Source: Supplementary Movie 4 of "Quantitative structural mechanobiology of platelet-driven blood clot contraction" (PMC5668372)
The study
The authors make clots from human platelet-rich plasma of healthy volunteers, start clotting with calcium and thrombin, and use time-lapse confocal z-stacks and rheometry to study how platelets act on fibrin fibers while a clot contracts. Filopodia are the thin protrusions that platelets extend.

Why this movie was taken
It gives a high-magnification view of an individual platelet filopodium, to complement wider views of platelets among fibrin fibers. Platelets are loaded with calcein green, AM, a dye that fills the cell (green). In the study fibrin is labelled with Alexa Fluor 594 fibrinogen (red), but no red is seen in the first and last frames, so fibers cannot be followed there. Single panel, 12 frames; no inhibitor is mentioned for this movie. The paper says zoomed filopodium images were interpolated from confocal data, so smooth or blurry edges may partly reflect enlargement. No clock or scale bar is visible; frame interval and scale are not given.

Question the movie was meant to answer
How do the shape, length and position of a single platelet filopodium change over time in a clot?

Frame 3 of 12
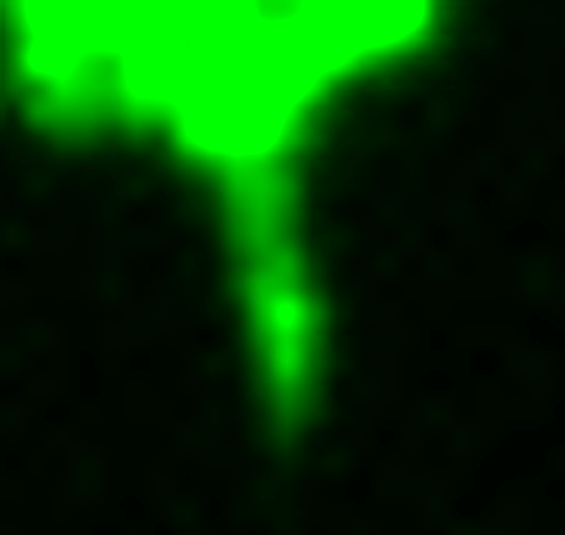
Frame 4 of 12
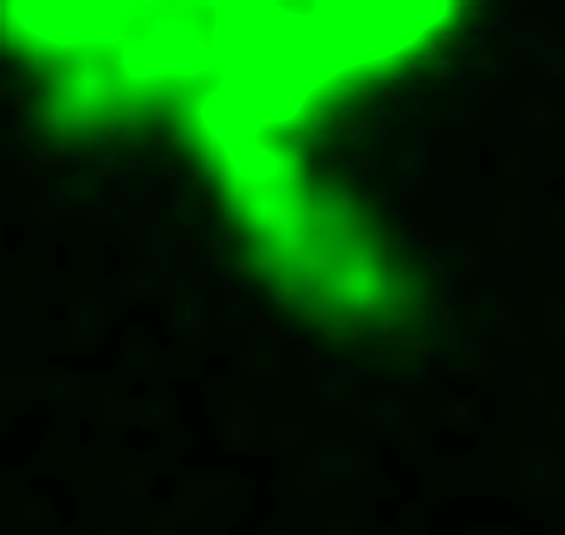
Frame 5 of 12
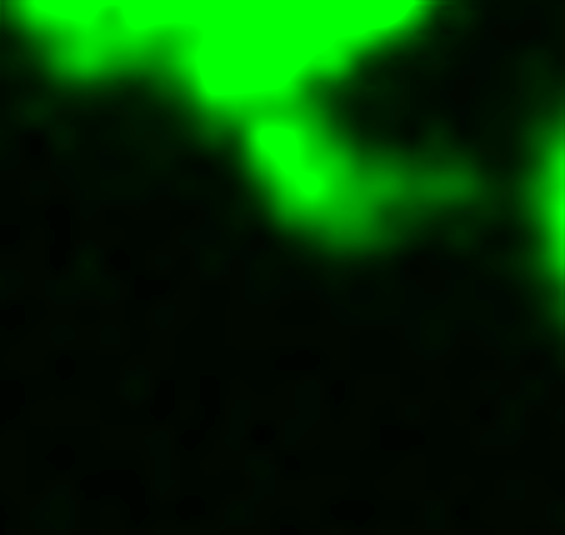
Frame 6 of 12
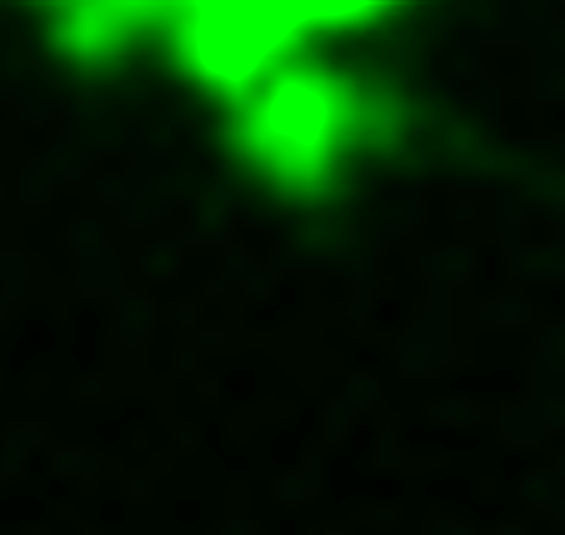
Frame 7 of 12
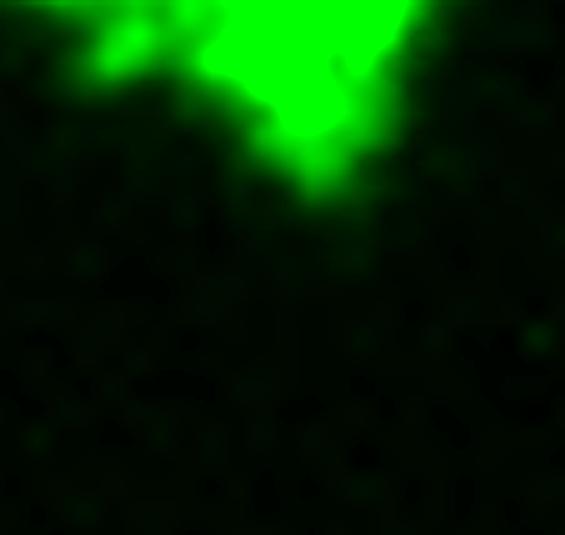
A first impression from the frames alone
Possible catch, pull and release of a lateral tether between the platelet and a neighbour. Seen: the tip swings away from the flank lobe (4). A thin process then bends toward a bright object that has entered the view (5). In 6 the shaft is a knob nearer the body, yet a faint strand slants from it to the field edge, ending at about the level where the process pointed and the object lay in 5. So the near end moved with the knob while the far end's level hardly changed. In 7 the strand is undetectable, and by 8 the shaft again points outward. Inference: a far end held by a neighbour or fiber, stretched as the knob withdrew and then released, fits this order better than random bending. It could be load-and-fail behaviour or a platelet-to-platelet cytoplasmic tether. Platelets are known to pull on fibrin through integrin αIIbβ3, but the fiber and contact are unseen. An out-of-focus process and a drifting neighbour remain possible.

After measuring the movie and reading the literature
Platelet strand briefly points at passing neighbour
In one event in one clot movie, a platelet's thin protrusion swings towards a bright object that is in view for only one frame, and in the next frame a faint strand still runs to the field edge before it is lost, but the movie cannot show whether anything was gripped, stretched or let go.

Platelets shrink a clot by putting out filopodia, gripping fibrin and pulling. Does Movie 4 catch one filopodium gripping something to its side, being stretched, and letting go?

The tests that claim needs are missing or unfavourable. Contact in frame 5 is not shown: the apparent bridge dips to 38, which the object's halo plus that of a free tip could produce. Red is absent in every frame, so no fibre can be checked. Depth cannot be followed. The object withdrew at least 32 pixels and out of view, so a held far end is a guess. The strand does not measurably thin, and its brightness is uneven.

The visible sequence is real, as 1 event in 12 frames. In frame 4 the filopodium leans right. In frame 5 it carries a sideways process aimed at a bright object present in that frame only. In frame 6 the filopodium is a knob, yet a faint strand runs from it to the edge. The same line search gives 14.8 there and 2.2, 4.2 and 3.0 in frames 4, 7 and 8; 2,570 random lines reach at most 4.2. A copy pasted into frame 7 scores 12.7 at full and 6.1 at half strength, so an equal strand is gone, though a weaker one or a short stub could remain. It exits near the level at which the process had pointed. Its near end rose about 72 pixels while the neighbouring lobe rose 14, which favours a local movement and is the best point for the tether reading.

The other movies favour the ordinary reading. Objects seen for one frame number 45 of 304 by a crude count. In Movie 2 a filopodium swings, bends and vanishes with no neighbour at its tip. In 1 of 5 movies (Movie 3, frame 10) a one-frame visitor is linked to the platelet by a faint green strand (23-30 against 3.9 +/- 1.3; 2-7 in the frames before and after), its inner part over a fibrin fibre. There the bright process belongs to the visitor, and arcs beside it suggest motion during the scan. Release was seen in 0 of 5.

The source paper (Fig. 1; text) describes extension-retraction and pulling across gaps, but says platelets do not release fibres. A later model includes detachment as a rule.

My judgement: a genuine single faint strand, most likely ordinary swinging and retraction beside a mobile neighbour (about 60%). Catch, stretch and release stays possible (about 13%). The original z-stack with fibrin would settle it.

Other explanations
1. True catch, stretch and release of a tether held by the neighbour or a fibre: about 13%. For: the order of frames 4-7, the common level of the far end, loss by frame 7, and a similar strand in Movie 3. Against: contact is not shown (halo control), no fibrin channel, the object itself moved away, no thinning can be resolved, brightness along the strand is uneven, a stub may remain in frame 7, release was seen in 0 of 5 other movies, and one event at an unknown interval cannot tell rupture from retraction or focus change.
2. The frame-6 strand belongs to the neighbour, as its own process trailing towards this platelet: about 15%. For: in Movie 3 frame 10 the bright end of the linking process is at the visitor. Against: in Movie 4 frame 5 the bright process belongs to the central platelet.
3. Depth or scan-time effect, such as strand and object in different planes or a moving cell smeared over slices: about 10%. For: the slice step is 0.8 um, and Movie 3 frame 10 shows repeated arcs beside the visitor, which would fit motion during the scan (inference). Against: the strand is straight, single and continuous from the knob.
4. Noise, compression or enlargement artefact: about 2%. The strand is about three times the largest of 2,570 null lines.

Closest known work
Nearest: PMC5668372 (source, opened in passages). Same: filopodia extend, cross gaps, retract and pull on fibrin. Left as new: only a one-frame strand towards a mobile neighbour, seen once here and once in Movie 3, with no shown mechanism.
PMC10449797 (opened in passages). Same: platelet filopodia pull on fibrin; its model lets a filopod detach from a fibre and re-attach. Different: release is a model rule, and platelet-platelet interactions are said to be rare until cells are brought close.
PMC4857101 (opened in passages). Same: forces needed to separate two platelets. Different: single-cell force spectroscopy, not a clot movie; no tether text came up with the words searched.
PMC4776100 (abstract only): dynamics of individual platelet filopodia during spreading on smooth and structured surfaces; no clot.
PMC5636895 (abstract only): optical-trap binding of integrin alphaIIb-beta3 to fibrin, a plausible grip; no filopodia.
Searches for platelet tethers and flow-induced protrusions returned no matching live clot report. The search covers only titles and abstracts of openly licensed papers, so absence is weak evidence.

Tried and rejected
Looked for Movie 4 inside Movies 1, 2, 3, 5 and 6 so that its fibrin and neighbour could be read there. A first match was undiscriminating. The second, scaled by image grain over eight orientations, gave no match (best-ranked alignments: mean correlation 0.84-0.91, contrast at most 0.057), while a mirrored, saturated crop of Movie 3 was recovered at the right orientation and offset with 0.995 and 0.067. The contrast margin is narrow, so the correlation gap carries the conclusion, and arbitrary rotations were not tested. Rejected as evidence of contact: the continuous-looking bridge in frame 5 at high gain, because free-tip and object halos could add up to it. Rejected as a counterexample: a seemingly long free strand in Movie 2 frames 3-5, because beyond about 60 px it fades to near background. Whole-cell drift as sole cause of the knob's retreat was rejected because lobe and body edge moved far less. In Movie 3 frame 10 my ridge tracker jumped to another arc at x 165 and shifted level between x 155 and 175, so continuity there rests on the image and on x 175-235.

